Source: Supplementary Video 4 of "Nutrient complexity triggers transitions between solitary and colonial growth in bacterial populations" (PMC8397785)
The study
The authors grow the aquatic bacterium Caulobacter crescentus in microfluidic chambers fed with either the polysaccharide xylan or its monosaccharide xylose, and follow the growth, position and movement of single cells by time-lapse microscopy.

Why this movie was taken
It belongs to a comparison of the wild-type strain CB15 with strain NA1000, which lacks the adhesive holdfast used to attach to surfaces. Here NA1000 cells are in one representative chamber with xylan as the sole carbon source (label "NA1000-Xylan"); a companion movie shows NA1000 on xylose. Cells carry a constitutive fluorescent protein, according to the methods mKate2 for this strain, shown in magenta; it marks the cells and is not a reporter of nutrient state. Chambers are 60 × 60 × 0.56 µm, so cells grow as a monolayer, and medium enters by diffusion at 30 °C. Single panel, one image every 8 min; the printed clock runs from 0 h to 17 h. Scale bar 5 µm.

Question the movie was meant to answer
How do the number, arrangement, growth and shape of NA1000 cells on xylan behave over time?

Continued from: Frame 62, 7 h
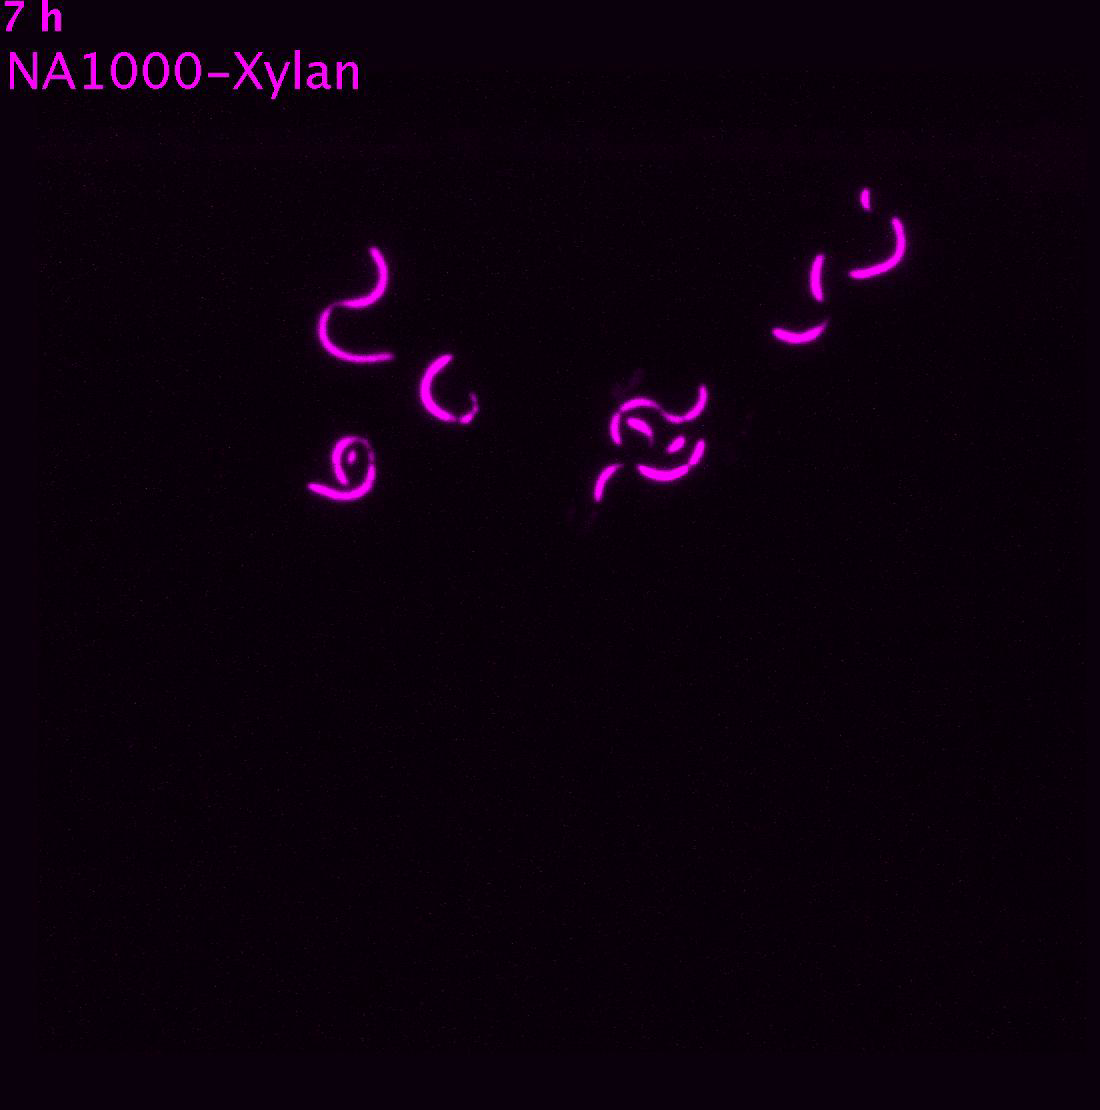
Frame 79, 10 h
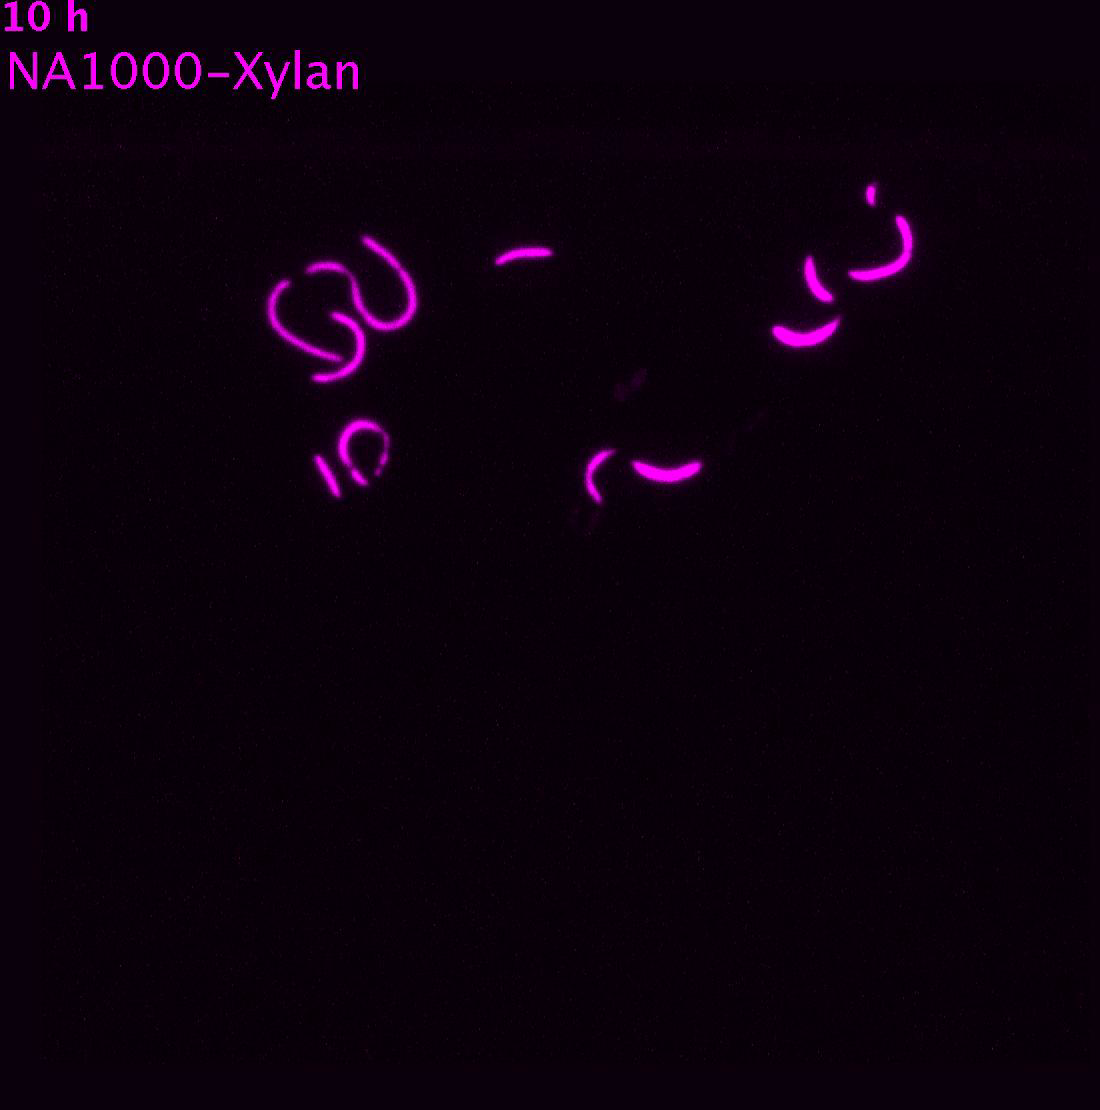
The NA1000 cells keep growing and dividing on xylan, yet freed cells still disperse, so numbers fall again. Most of the loss comes early, when the lower clump empties to two cells with no new ghosts, again favouring departure over lysis. The survivors lengthen, even scattered ones, so growth does not require a clump; their own surface enzymes or sugars diffusing in could feed them.

Division sites in the long cells are uneven. The S-shaped pair sheds a short end piece, then its lower sister breaks partway along while the original neck stays joined, so a second division finishes before the first. The spiral's outer arm splits off a rod and an arc, and a similar arc soon lies against the S-shaped filament. The crescent, by contrast, constricts at its middle and one half departs; the remaining rod then pinches near one end, and one like it appears farther away, so freed cells apparently move in steps.

The chain's middle cell lengthens, constricts and loses a part. Its lower neighbour and the clump's remaining crescent become thicker while the S-shaped filament stays slender, suggesting that width control varies between cells.

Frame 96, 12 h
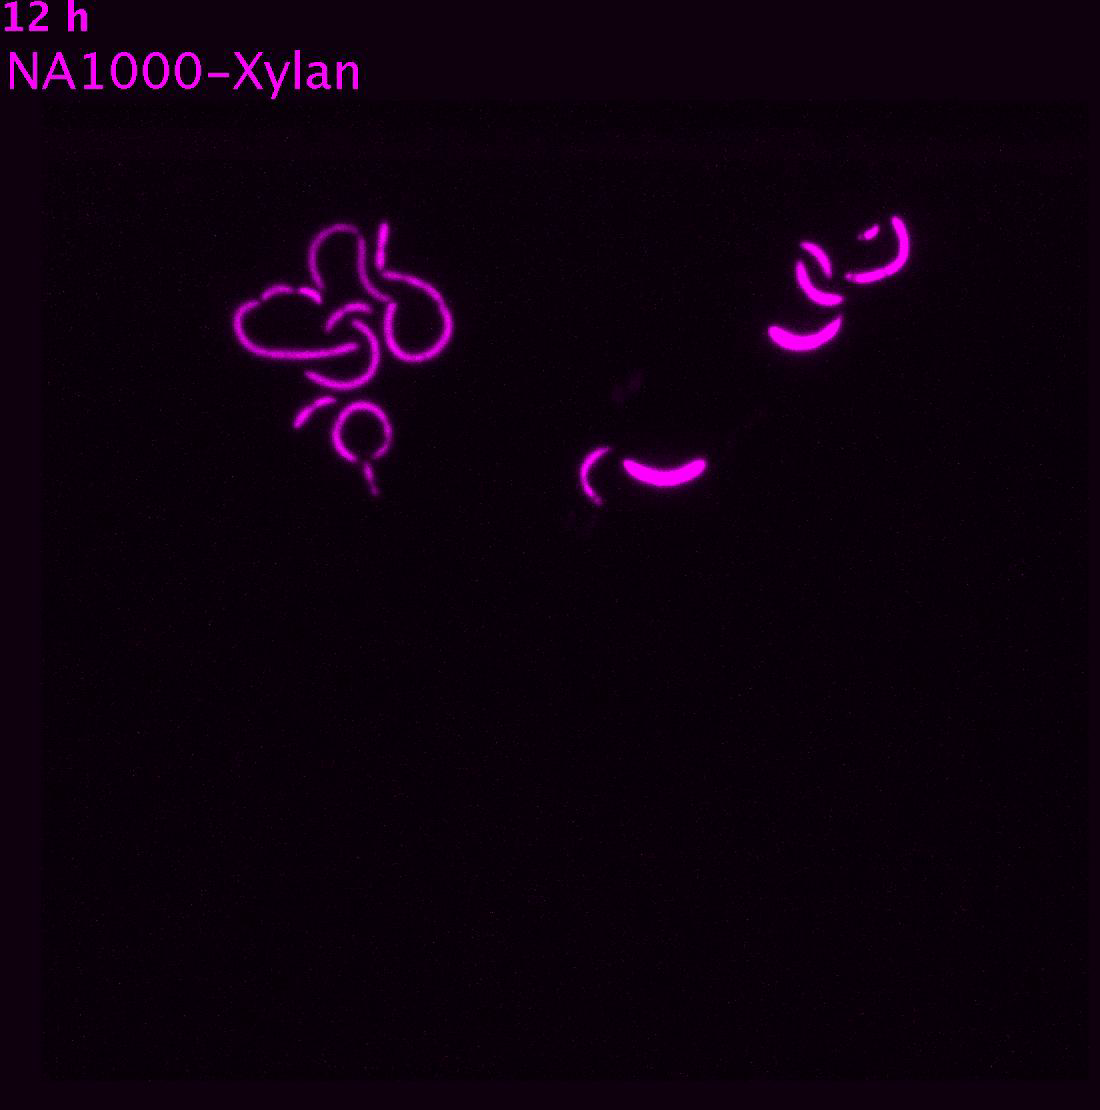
The NA1000 cells now add biomass mainly by lengthening, and for the first time more division products stay than leave; total cell length rises by roughly half. Departure continues, though. The lone rod constricts at its middle and then goes as a whole, and the rod beside the ring splits in two, after which only one similar cell is found, now against the lower arc. One of the short cells there leaves later. The S-shaped filament's original neck opens into a gap early, yet both halves keep elongating and stay entangled with the neighbouring arcs.

These filaments divide near their ends rather than in the middle. The left arc, the lower arc and the outer arm each release short, roughly swarmer-sized cells, most of which remain alongside. In other work, the MipZ gradient positions FtsZ away from the poles; here, division has probably fallen behind growth, so only near-end sites are completed. The ring closes as its arc lengthens, and its pinched fragments trail outward as a tail.

In the other group, the chain's middle cell splits in two and both daughters stay. The two thick crescents widen and lengthen without dividing, the one at the old clump by nearly half, so growth and septation seem uncoupled there too. Staying put without a holdfast probably reflects entanglement or incomplete separation.

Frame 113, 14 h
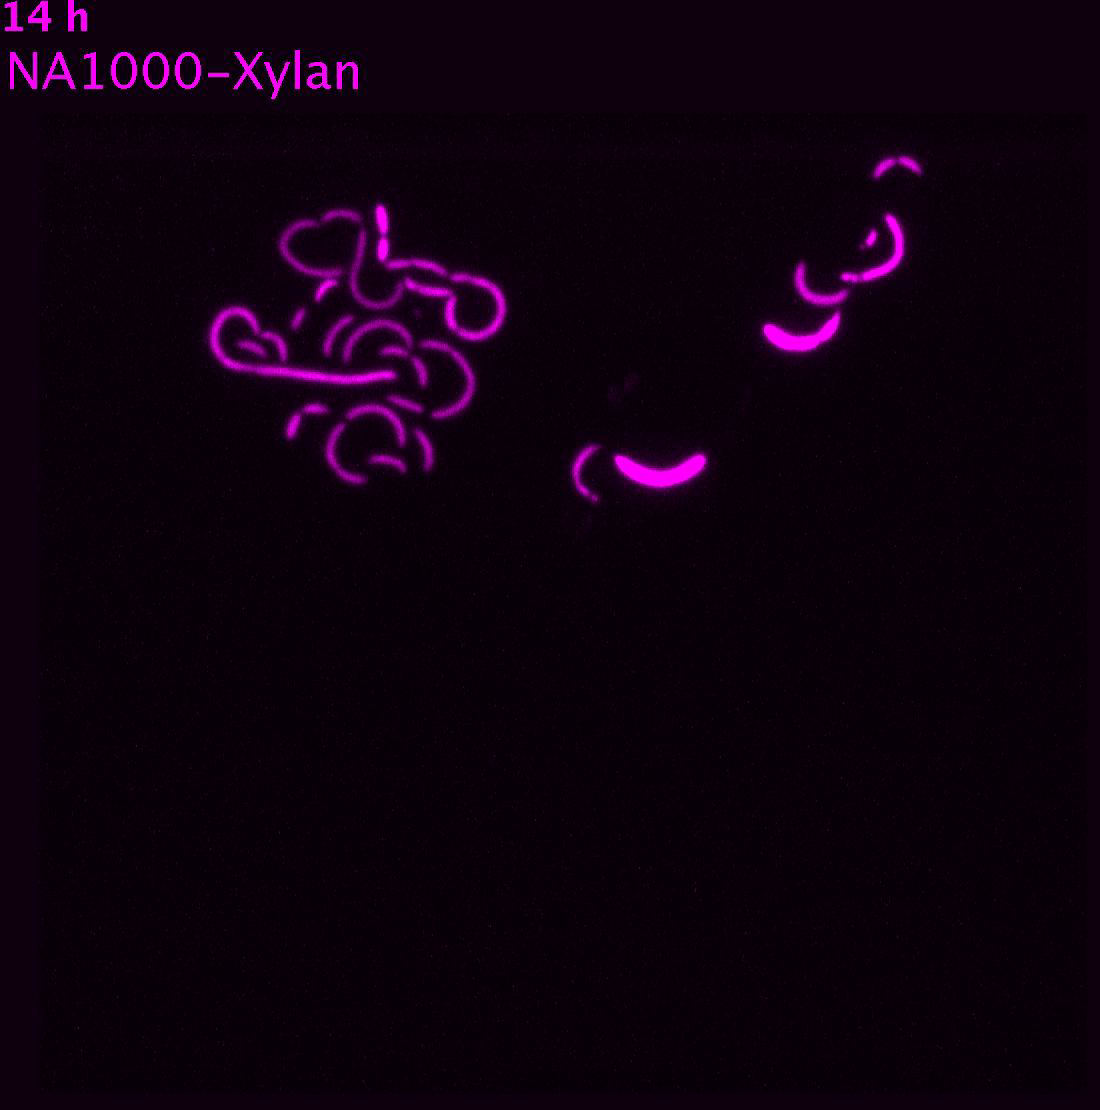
The NA1000 cells now multiply within one tangled group: division there outpaces departure, so the group gains many cells. Near-end division continues. The right-hand loop sheds a piece from one end, then from the other, while its middle stays long, and the left arc keeps elongating with short cells sheltered inside its hook. Late on, the ring also breaks into arcs, so the delayed septation is partly catching up. Growth of the long cells probably drives the rearrangement, as elongating arcs push on neighbours. Close packing could help cells share released sugars, but this movie cannot test that.

Retention remains incomplete without a holdfast. Short cells beside the ring come and go. Its tail of fragments disappears late; in the same image a few short cells lie on the far side of the group, then vanish, so the tail may have contained motile cells. In the chain, both daughters of the middle cell divide early within about 25 minutes; three of the four products then leave in a single 8-minute step. A similar cell appears at once near the chamber edge, stays, and constricts into two.

The two thick crescents still do not divide and lengthen by only about a tenth, so their defect looks persistent.

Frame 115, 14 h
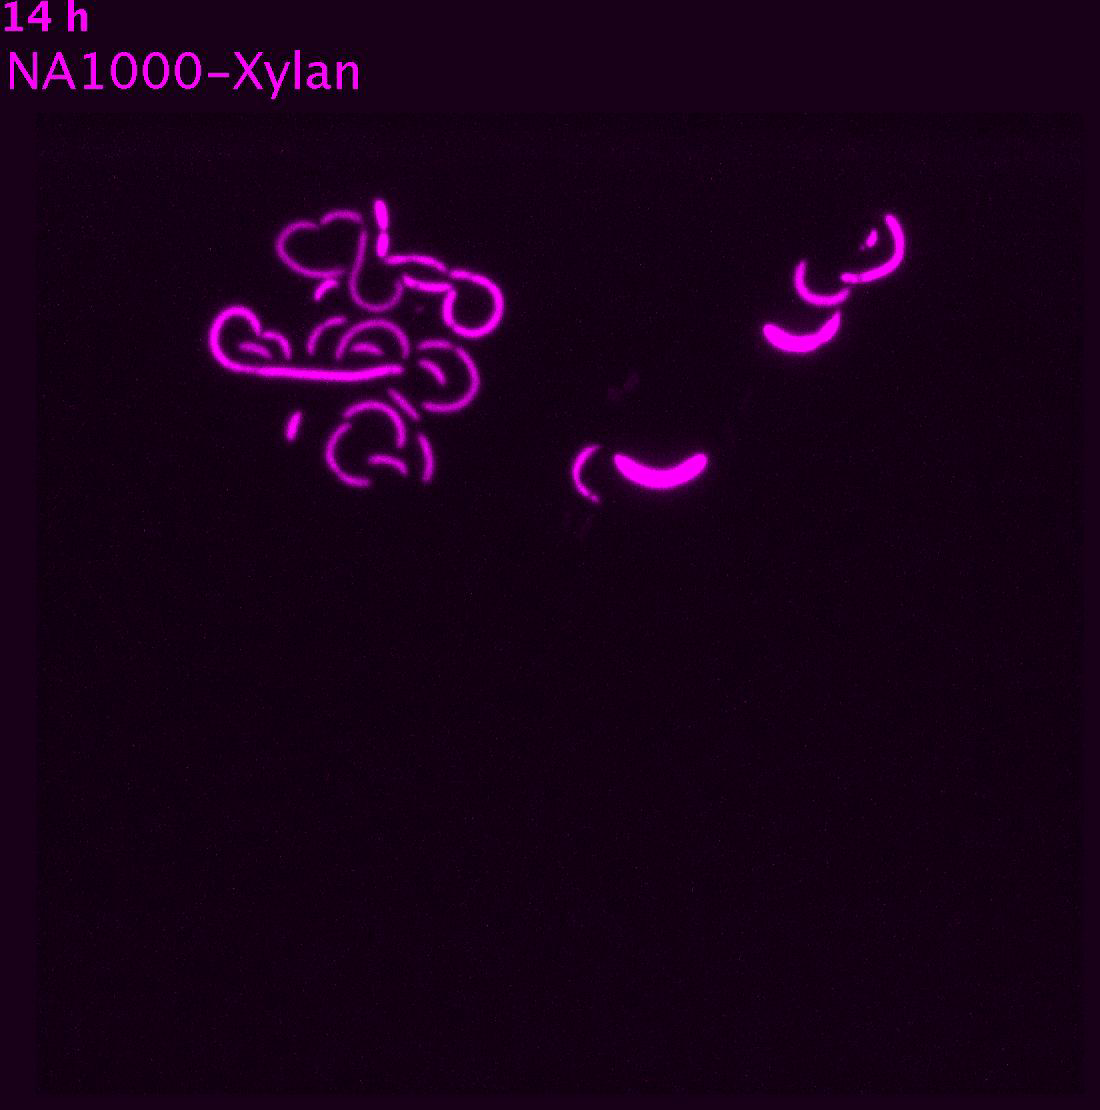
Departure again outweighs division over these 16 minutes, and the NA1000 cells that go are the short ones at the edges. Beside the ring's arcs, one sister of a short pair leaves within 8 minutes while the other stays put, as expected if the swarmer swims off. The small body near the left arc's hook goes too. A short, blurred cell appears below the group in one image only, probably caught moving through.

The constricted pair near the chamber edge first pivots, then both halves vanish together without a ghost. From other work, a late predivisional Caulobacter cell can already rotate its flagellum at the swarmer pole. Without a holdfast anchoring the stalked half, that flagellum could carry off the whole pair, though flow could do the same.

The long cells stay in place. The rightmost arc opens a gap near its upper end, continuing near-end division, and a short cell inside the central arch shifts inward. The thick crescents show no change.

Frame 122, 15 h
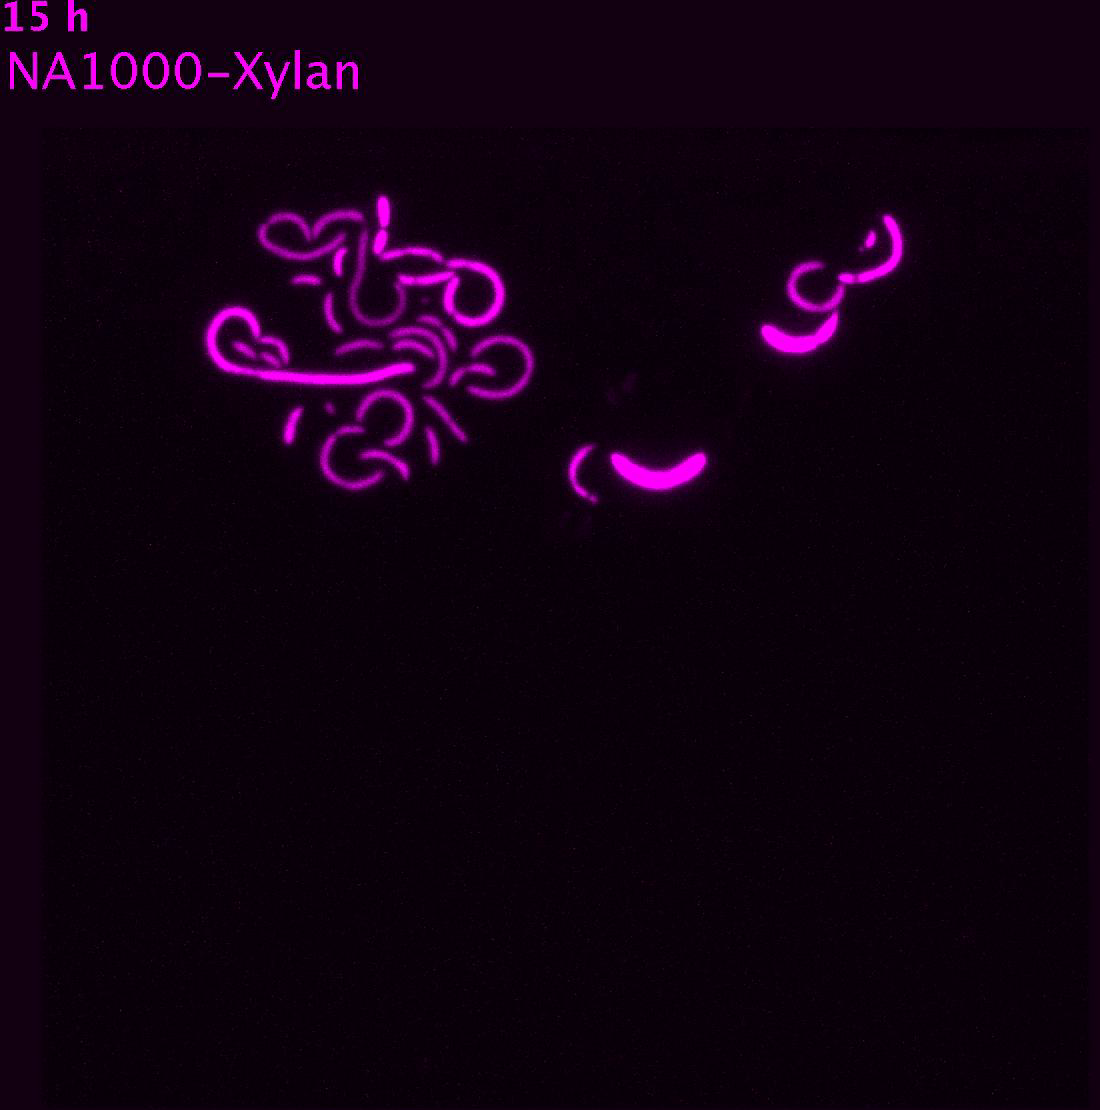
The NA1000 cells keep multiplying inside the tangled group, and most daughters now stay, although the group still leaks. The piece cut from the rightmost arc settles against the central arch, while the arch lengthens and swings around it, probably helping push that right-hand arc outward. The ring's upper arc curls more tightly as both ends stay boxed in. Growth of neighbours thus seems to reshape the group.

Short cells beside the arch change place and orientation almost every image yet remain inside. Swimming or jostling could move them, while surrounding filaments may cage them; no holdfast is needed for that kind of retention. Escape remains possible: midway, the lower-right arc abruptly loses about half its length, and a short cell appears in the empty chamber in one image only, perhaps the freed daughter.

In the chain, the slender crescent lengthens towards a closed ring. The thick crescents beside it and at the old clump barely change, so local sugar shortage alone is a poor explanation for their arrest.

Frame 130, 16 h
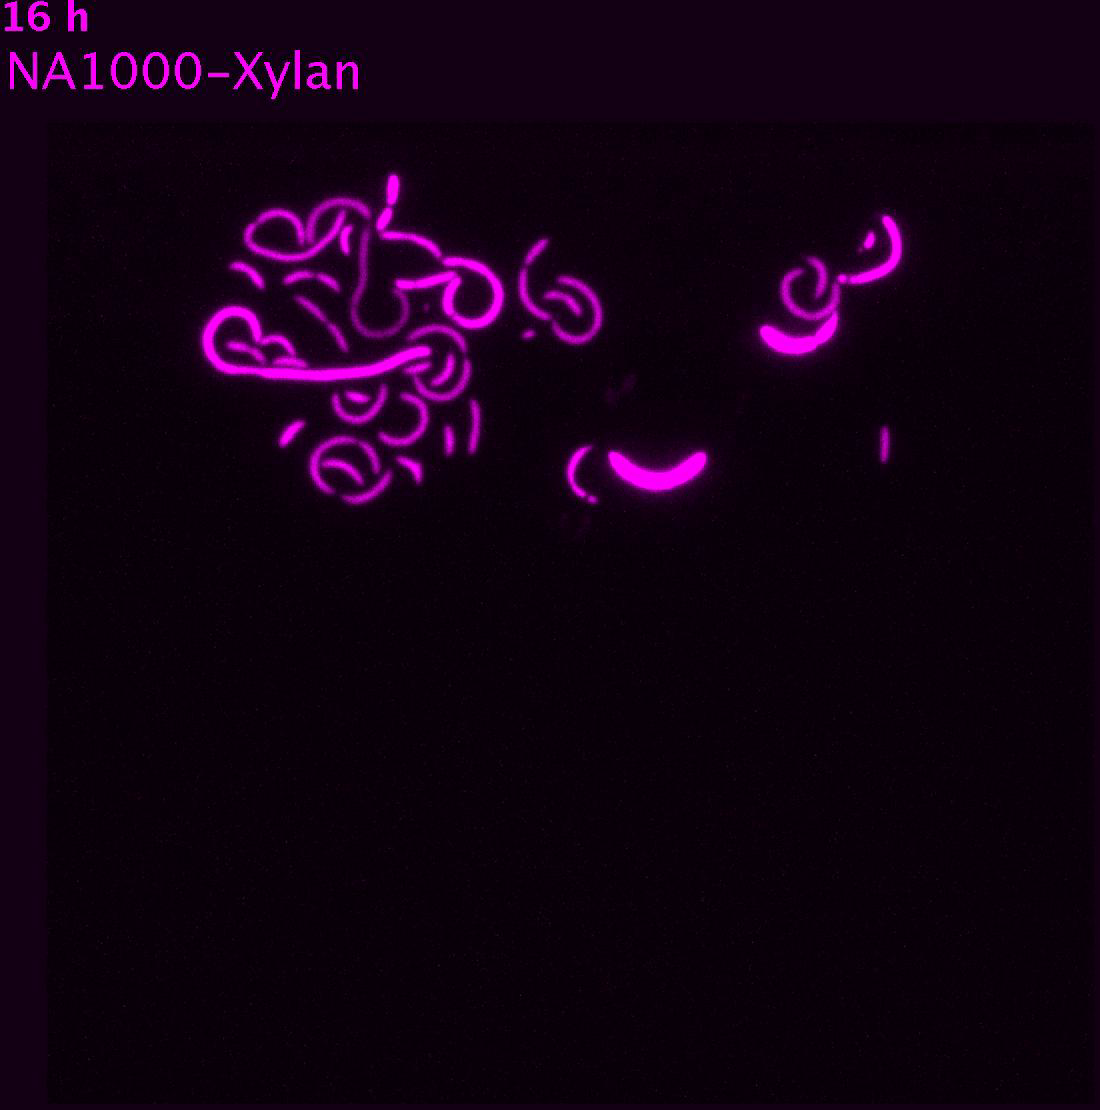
The NA1000 group now divides and sheds cells in sets as well as singly. Midway, the right-hand arc unwinds from the group with its enclosed arc; the set then pivots and comes to rest apart, its curved members still interlocked. A swimming member or growth pressure could have broken the hold, since no holdfast resists either.

Septation continues inside. Below the long left arc, one arc closes into a ring that late on splits into two comparable arcs, so division is no longer confined to near the ends, as earlier notes emphasised. A neighbouring arc also closes around a short cell. At the left edge, a short cell constricts in two, then one sister departs.

A short cell in the empty chamber appears at three different places, turning and changing heading. If it is one cell, that favours swimming over steady flow.

The chain's slender cell closes, then coils an end inward or divides there. The thick crescents remain arrested.

